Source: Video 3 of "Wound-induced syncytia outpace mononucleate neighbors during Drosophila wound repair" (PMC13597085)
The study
The authors wound the notum of living Drosophila pupae (about 15-18 h after puparium formation) with a single laser pulse and film the surrounding epithelium, a single layer of cells, to learn how individual cells behave during repair.

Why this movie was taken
It follows individually marked cells near a wound. Scattered cells were made to express actin-GFP (green) by a heat-shock flip-out Gal4 method; their neighbours do not express it. All epithelial cell borders carry the adherens junction protein p120ctn-RFP (orange-red). No gene was knocked down. One panel. The arrow in the first frame points to the labelled cell of interest; W marks the wound region, at the bottom of the field. The first frame is labelled pre-wound; after that a clock in h:min runs to 06:30. In general, the authors imaged before wounding, just after, every 2 min for 30 min, then every 10 min; the exact intervals here are not stated. Spinning-disc microscopy; scale bar 10 µm.

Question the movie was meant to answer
What happens over time to the marked cell, its outline and its green label after a nearby wound?

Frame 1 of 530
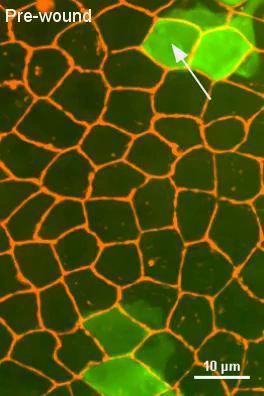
The pupal notum is covered by a single sheet of epithelial cells, held together near their apical surfaces by a belt of adherens junctions. In these belts p120-catenin binds the cadherin tails and stabilises them, so p120ctn-RFP outlines each cell. Actin-GFP is made only in scattered flip-out cells and labels both their actin filaments and the unassembled actin in their cytoplasm. It therefore tests two things: how a cell reshapes its cytoskeleton, and whether its contents stay its own. After wounding, epithelia are known to close the gap by actin cables, crawling, stretching and neighbour exchange, and in this tissue also by cells fusing into syncytia. An intact border with confined actin-GFP would mean the cell remains separate. Border loss with label spreading into a neighbour would point to fusion.

For now the sheet is intact: polygonal cells about 10 µm across share continuous junctions, with no gap or cells drawn out toward the future wound. The marked cell lies several cell rows away from it, and a complete border separates it from a brighter labelled neighbour, the unequal actin-GFP suggesting unmixed cytoplasms. Fainter label extends past the junctional outlines of some labelled cells, probably basal protrusions or cell bodies lying beneath neighbours, so such overlap alone will not prove that contents have been shared.

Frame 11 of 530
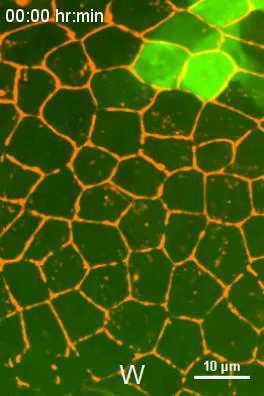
The laser pulse has ruptured the epithelium nearest W. There, continuous junctions have broken into p120ctn-RFP fragments, and the two actin-GFP cells that stood there have lost their label, most likely because their membranes tore and their contents escaped. In this tissue, pulsed-laser wounds are known to do this through an expanding cavitation bubble, which damages cells beyond the burned centre.

Farther out the cells keep their shapes and neighbours, but many belts now have short gaps and more p120ctn puncta lie inside the outlines. This could be adherens junctions being sheared or taken up, or a slightly different focal plane, so the gaps alone do not show fusion. The whole sheet sits about 4 µm closer to the wound without obvious stretching, which may be repositioning rather than migration.

The marked cell appears intact: most of its border with the brighter neighbour persists and their actin-GFP levels still differ, so there is no sign yet of mixing.

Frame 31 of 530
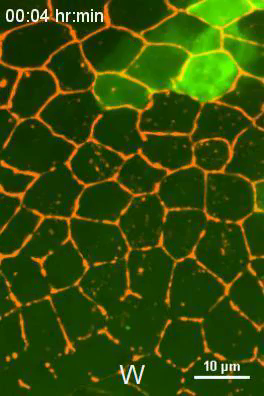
The marked cell has begun sharing its cytoplasm with the previously unlabelled neighbour on its wound-facing side, the first strong evidence here for cell fusion. By 2 min that neighbour has filled with actin-GFP up to its own outline while the marked cell has dimmed, and by 4 min the two are closer in brightness. The recipient gains signal even as the general background falls, and new synthesis would be too slow, so existing actin-GFP has probably passed through an opening.

The p120ctn belt between them still looks continuous, so the opening probably lies in the lateral membranes below it. Mixing can therefore precede border loss, which my first criterion did not allow for. The cell at the marked cell's other side, away from the wound, shows only a diffuse, graded haze, which could be basal overlap.

Nearer the wound, one border between unlabelled cells has largely disappeared, leaving stubs; this could be fusion or damage, and without label we cannot tell.

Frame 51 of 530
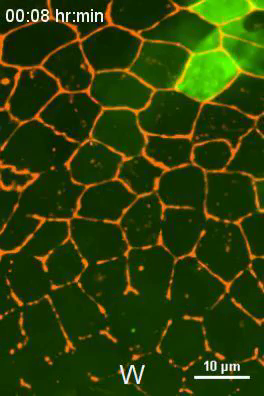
The shared cytoplasm has extended to a third cell, one row closer to the wound. By 6 min this previously unlabelled cell fills with actin-GFP to its own outline while the marked cell and first recipient dim. By 8 min all three are similarly faint, as expected if one pool of actin-GFP is being diluted into a growing volume. Gap junctions are far too narrow to pass actin-GFP, so larger openings, probably fusion pores, must connect these cells.

Both borders crossed by the label still carry p120ctn. A gap at one corner of the newer border has even closed, strengthening the case for openings below the junctions. The bright neighbour keeps its label, so the sharing is selective. The haze in the cell behind the marked cell has faded, consistent with basal overlap.

Elsewhere, a border between two unlabelled cells has broken down to puncta, and a small cell beside them has crumpled and shrunk; without label, fusion there remains only a possibility.

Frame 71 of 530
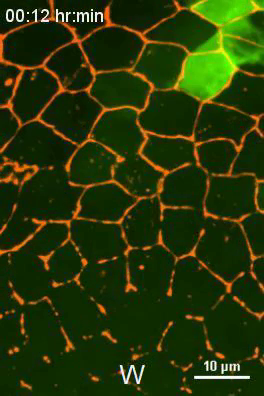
The syncytium's wound-facing end is now losing a junction, while its label reaches more cells. Between 8 and 10 min the p120ctn belt between the third labelled cell and the small cell on its wound side thins to dots, and by 12 min it is gone, leaving a blunt stub and one shared outline. Because the rest of that outline is intact, a focus shift is unlikely. Fusion probably opened the membranes here and the junction was then dismantled, but the small cell is still too faint to show convincingly that it received actin-GFP.

The unlabelled flank neighbour, which borders both of these cells, fills evenly with actin-GFP up to its own outline by 10-12 min and becomes as bright as the third cell. Its belts with the pool persist, so this again looks like mixing through openings below the junctions.

The cell flanking both on the other side keeps a faint actin-GFP signal above its unlabelled neighbours while the third cell dims, so it has probably joined too. Its belt with the small cell has opened a gap at the same corner.

The two belts crossed earlier, from the marked cell to the third cell, remain continuous, so mixing and junction loss are on separate timetables. The bright neighbour still keeps its label.

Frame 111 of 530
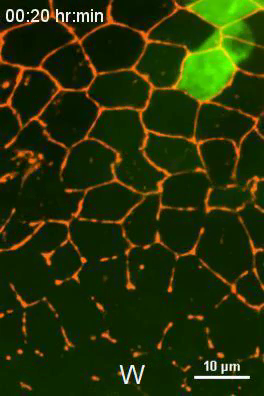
The labelled syncytium is consolidating, and its contents are evening out. The third and small cells share one smooth outline, and the small cell now holds as much actin-GFP as the third, so it has joined. The flanking cell also keeps its level while the third cell falls, and a second flanking cell, beside the first recipient, brightens evenly to the pool's level by 16-18 min, making it another probable recipient. The pool's slow dimming therefore fits further sharing; bleaching is unlikely, because the bright neighbour does not fade.

One recipient is lost. The flank neighbour that filled by 10-12 min fades from about 14 min and is nearly back to the level of unlabelled cells by 20 min, as a gap opens in its outer border. It may be leaking through damaged membrane. Its neighbours in the pool do not drain with it, so its connection may have closed, or been only brief.

The corner gap beside the flanking cell has nearly closed, so it was weak evidence for fusion; a wider gap has opened on that cell's far side, where the crumpled cell's outline is breaking into p120ctn puncta. Beyond it, an unlabelled cell loses about half its apical area between 12 and 18 min, and on the opposite side another, buckling since about 8 min, collapses into a tangle by 16 min. Both may be losing tension through fusion or damage; contraction or extrusion remain possible.

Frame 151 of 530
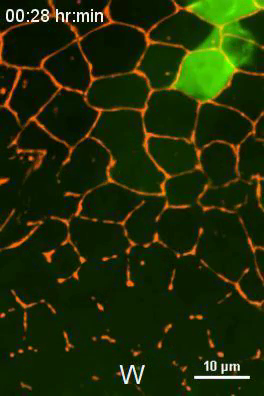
The epithelium is repairing and tightening many of its junctions while still losing others, so a gap in p120ctn does not commit a cell to fusion. By 28 min the fused third and small cells lie within an even smoother single outline with the stub nearly absorbed, as expected if one cortex now tensions a shared cell. The flanking cell has regained its far border and the crumpled cell is again enclosed by a thin, rounded outline, so the gap I noted there was also weak evidence for fusion.

On the other side of the syncytium, the buckled belt above the shrunken cell has straightened, suggesting tension is returning, and a junction is reforming around the opened neighbour.

Just wound-side of the syncytium, however, a border between two unlabelled cells has detached from its upper vertex since about 24 min and ends freely. That could be another early fusion or a repairable break. Actin-GFP shows no convincing new spread, and the bright neighbour still keeps its own.

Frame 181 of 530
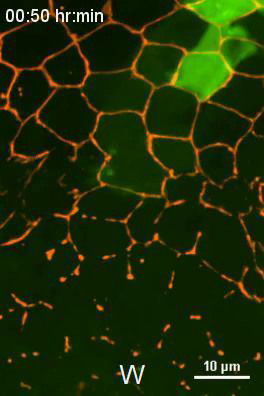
The labelled syncytium now appears to be reorganising its actin at its edges. At 40 min a faint actin-GFP patch extended past its wound-facing outline; by 50 min that has faded to a haze along the belt, and new bright spots straddle the border with its unlabelled flank neighbour. Short-lived, local signals like these fit actin-rich protrusions, probably reaching under adjacent cells, better than another fusion, which should fill a whole recipient evenly.

The wound-facing lobe has also widened by about 2 µm into that flank neighbour, whose apical area narrows. Whether the syncytium pushes or the neighbour yields is unclear. That neighbour's opposite border is meanwhile retracting to a short stub, so it may be fusing farther along the row or merely losing a damaged junction.

Beyond it, the once-buckled belt of the shrunken cell has reformed into a cleaner, more continuous edge. The belts inside the labelled pool still persist, and the bright neighbour remains separate.

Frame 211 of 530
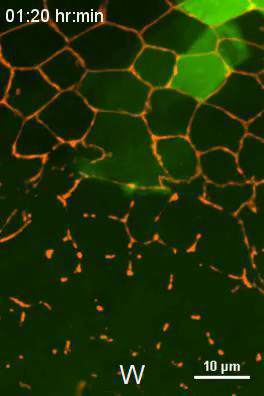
The labelled syncytium is becoming part of the wound's leading edge, spreading sideways as well as facing W. Its actin-GFP, nearly even at 60 min, gathers at the wound-facing corner by 70 min. By 80 min it forms a patch ahead of that corner and bright foci along the margin, probably lamellipodia with some cortical actin.

The corner advances about 3 µm into the failing flank neighbour, faster in each 10 min step, and folds the neighbour's remaining border into a hairpin. Actin leading this advance favours active crawling over the neighbour simply yielding. On the other side, the small unlabelled cell loses its outline and the syncytium's margin extends into its place; loss, fusion or being covered are all possible.

Wound-side junctions are detaching from this margin while fragments nearer W barely move. The broken borders I called possible early fusions there now look more like dying cells being left behind. Belts inside the labelled pool persist, and the bright neighbour remains separate.

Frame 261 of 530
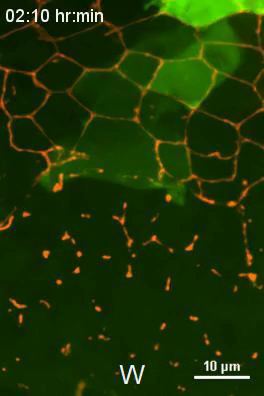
The labelled syncytium has become a broad, migrating front. Its wound-facing margin widens from about 16 to 25 µm, more than the slight sideways drift of the sheet can explain. By 110 min an actin-GFP-filled fringe extends along most of this edge, with a blunt foot at one corner and another passing beside a stranded junction fragment by 130 min. These are probably lamellipodia; the first foot could also belong to the faintly labelled flanking cell.

Behind the fringe, the old p120ctn belt breaks into a dashed line from 110 min. Cadherins need a partner cell, so losing the wound-side neighbours probably removed what stabilised it. This favours a free edge over fusion there.

The failing flank neighbour's hairpin closes into a loop by 90 min, then flattens into a junctional tangle by 120 min as the syncytium takes over its place. Overgrowth, squeezing out or late fusion all remain possible. Belts inside the pool persist, and the bright neighbour remains distinct.

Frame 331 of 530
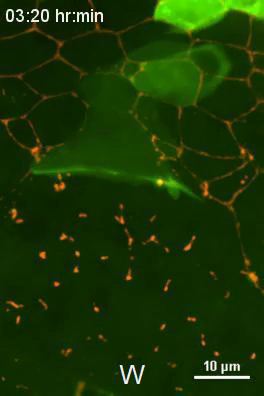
The syncytium is becoming a single unit at the junction level, about three hours after its cytoplasm began mixing. The p120ctn belt between the first recipient and the third cell fades to remnants by 170 min and is lost across the middle by 180 min, leaving one smooth actin-GFP-filled body, while other borders nearby remain traceable.

Two labelled members lose apical area at the same time. The marked cell stays ringed by p120ctn, but its outline narrows steadily from about 8 to 4 µm between 2:10 and 3:20. The flanking cell shrinks to a small box of roughly a third of its area, and its belts with the pool break into dots by 3:20. Loss of volume into the shared body or actomyosin contraction could explain both; extrusion is not excluded. The bright actin-GFP spot beside the marked cell from 2:50 lies at the adjoining tip of the bright neighbour, so it does not show actin gathering in the marked cell itself.

The leading edge has switched from a broad fringe to a taut actin-GFP line by 200 min, probably an actomyosin cable, with a lamellipodium-like foot at one end. The front widens to about 30 µm but hardly advances, and leftover belt fragments and much of the flank tangle clear. Nearby, two unlabelled cells repair their broken border. The bright neighbour remains distinct.

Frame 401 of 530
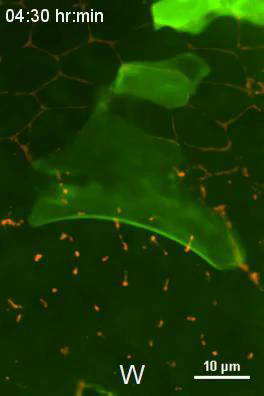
The syncytium is now moving its mass into the wound. It first extends sideways: by 3:30 a thin actin-GFP point reaches along the open margin, then fills out into a broad sheet with bright foci. The middle of the front moves only about 3 µm by 4:10, then 4 to 6 µm more by 4:30. Stranded p120ctn fragments stay put as the front passes, so it probably slides over or under them. The smooth actin line I took for a cable may therefore be, at least partly, the edge of a crawling lamella.

Its rear is meanwhile narrowing. The small ring of the marked cell collapses to a clump of p120ctn by 3:40 and is gone by 3:50, and the apical area beside it shrinks to a strand as neighbouring cells close in, suggesting contents are drawn forward.

On the advancing flank, the labelled flanking cell's shrunken outline breaks into puncta by 3:30 and its place becomes continuous with the pool, so it has probably been absorbed. The second flanking cell behaves differently: its belt with the pool also fragments, but by 4:00 it is a dark, smooth-edged profile beside the labelled body. Either its earlier faint label lay beneath it, or it no longer shares the pool. A focus change by 4:30 makes border loss less certain. The bright neighbour remains distinct.

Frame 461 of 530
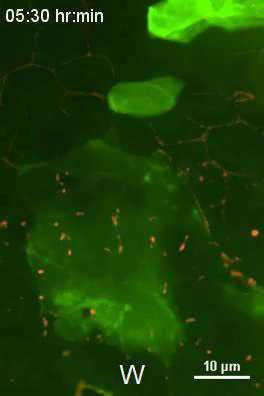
The syncytium has switched to fast crawling. Its smooth actin edge advances about 6 µm by 5:00; irregular actin-rich fingers and ruffles break past it by 5:10, then merge into a broad lamella that carries the front a further 15 to 18 µm by 5:30. Branched actin polymerisation probably drives this. The old line stays as a faint band behind the ruffles at 5:20 and is almost gone by 5:30, so it was probably a real actin bundle that was bypassed and dismantled, which partly revives my cable reading.

Most p120ctn fragments stay put as the lamella passes, but one is pushed ahead and ends in a dark pocket surrounded by actin-GFP; engulfment is possible.

The rear strand thins to a faint tether toward the bright neighbour, which keeps its label, and label is lost from one flank. The front brightens while the region behind it dims and the surrounding tissue stays steady, so general bleaching cannot explain the shift; the syncytium appears to concentrate its contents toward W, perhaps with some material coming into focus.

Farther along the wound margin on that same flank, a second actin-GFP-labelled stretch comes into view from about 4:50 and brightens. It has no visible link to the marked cell's syncytium, so it probably arose from another labelled cell, and shows that the repair front is advancing from more than one place.

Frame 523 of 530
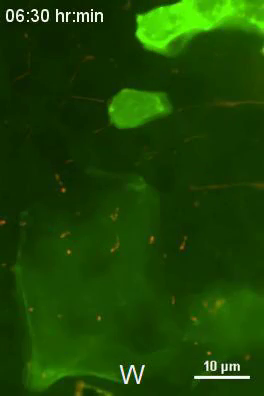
The syncytium is changing from ruffled crawling to a smooth, probably tensioned edge, while its rear catches up. Ruffles carry the front another 5 to 6 µm, mostly by 6:00, and then vanish. The margin becomes a smooth inward-curved arc next to the debris at W, and actin-GFP gathers along it and, by 6:20, along one straight flank. Such curves are typical of contractile actin bundles strung between adhesion points, so actomyosin tension is probably replacing branched actin growth here. The debris may also hold the front back.

On the other flank the wound gap is being covered from both sides. The second labelled stretch of margin brightens and spreads toward the syncytium, and from 6:10 a faint actin-GFP sheet fills the space between them next to W. The two fronts have met or overlap; whether they fuse cannot be told from this label.

The tether to the bright neighbour, still a thin thread at 5:40, is gone by 5:50, and the rear recedes by about 4 to 5 µm, so the syncytium is relocating and not just spreading. The label of its main body stays nearly constant. The dark pocket fills in by 5:50, and many p120ctn fragments near the front disappear by 6:00; uptake is possible, but not shown. Behind, unlabelled borders now run long and parallel to the wound, though partial defocus hides whether those cells stretched or fused. The bright neighbour becomes more compact and still keeps its actin-GFP after 6.5 h.

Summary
The notum epithelium repaired its wound partly by pooling neighbouring cells into a syncytium that became a motile leading edge. The laser pulse broke junctions and killed or emptied cells near W. Farther out, the marked cell's actin-GFP filled one unlabelled neighbour by 2 min and a third cell by 6-8 min, diluting as it spread, so cytoplasm was being shared. A small wound-side cell lost its border with the third cell by 12 min and by 16-18 min held the same label level, as did a flanking cell. A second flanking cell matched the pool for a time but was dark by 4:00, and another neighbour filled by 10-12 min and then lost its label as its outer border opened, so not every transfer lasted. Some other broken junctions were repaired. As wound-side cells were lost, the syncytium gained a free edge. From about 50-80 min it sent out actin-rich protrusions, and it widened to about 30 µm by 3:20 behind a smooth actin line. The belt between the first recipient and the third cell was lost by about 3:00, while the marked cell and the flanking cell shrank apically and then lost their outlines. The syncytium then moved its mass forward, advancing fastest with ruffles between 5:00 and 5:30, and finished with a smooth, probably tensioned arc beside W at 6:30, where its label met or overlapped a second labelled front coming from one flank. Its rear followed.

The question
The marked cell lost its separate identity within minutes: its actin-GFP passed into unlabelled neighbours, giving a dimmer shared pool (frames 31 and 51). Bleaching does not explain the dimming, because the touching bright neighbour did not fade in step over the first 20 min. Its p120ctn outline lasted much longer. It remained at 50 min (frame 181), shrank steadily after about 2:10 to a small ring by 3:20 (frame 331), and was gone by 3:50, while the pooled label moved into the wound (frames 401-523). The movie shows sharing of contents clearly, and cell fusion is the best explanation. It answers the rest only partly. It does not show the membrane openings, how many unlabelled cells joined for good, or whether the marked cell's apical outline collapsed, was dismantled or constricted, and late defocus weakens border evidence.

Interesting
1. Cytoplasm mixed while p120ctn belts stayed continuous, in one case for nearly three hours. Fusion may open lateral membranes first and remove junctions later. I am confident of the order, less of the location. Imaging a membrane marker through the cell's depth, or correlative electron microscopy, could find the pores.

2. The bright neighbour touched the marked cell yet stayed a separate, labelled cell for 6.5 h, while sharing spread toward W, and one wound-side recipient filled and then emptied within about 20 min. Local membrane damage or cell state might determine who fuses and who stays fused. The selectivity is clear here, but single examples cannot establish a rule. Photoactivatable GFP in many cells, with a membrane-damage dye, could test whether damage predicts fusion.

3. The syncytium's edge alternated between smooth actin lines and ruffles as its rear emptied forward. Pooling may concentrate actin at the front, with myosin tension and branched actin growth trading places. I am fairly sure of the alternation and unsure of the cause. Myosin and Arp2/3 reporters, local inhibition, and comparison with single labelled cells at the edge would test this.

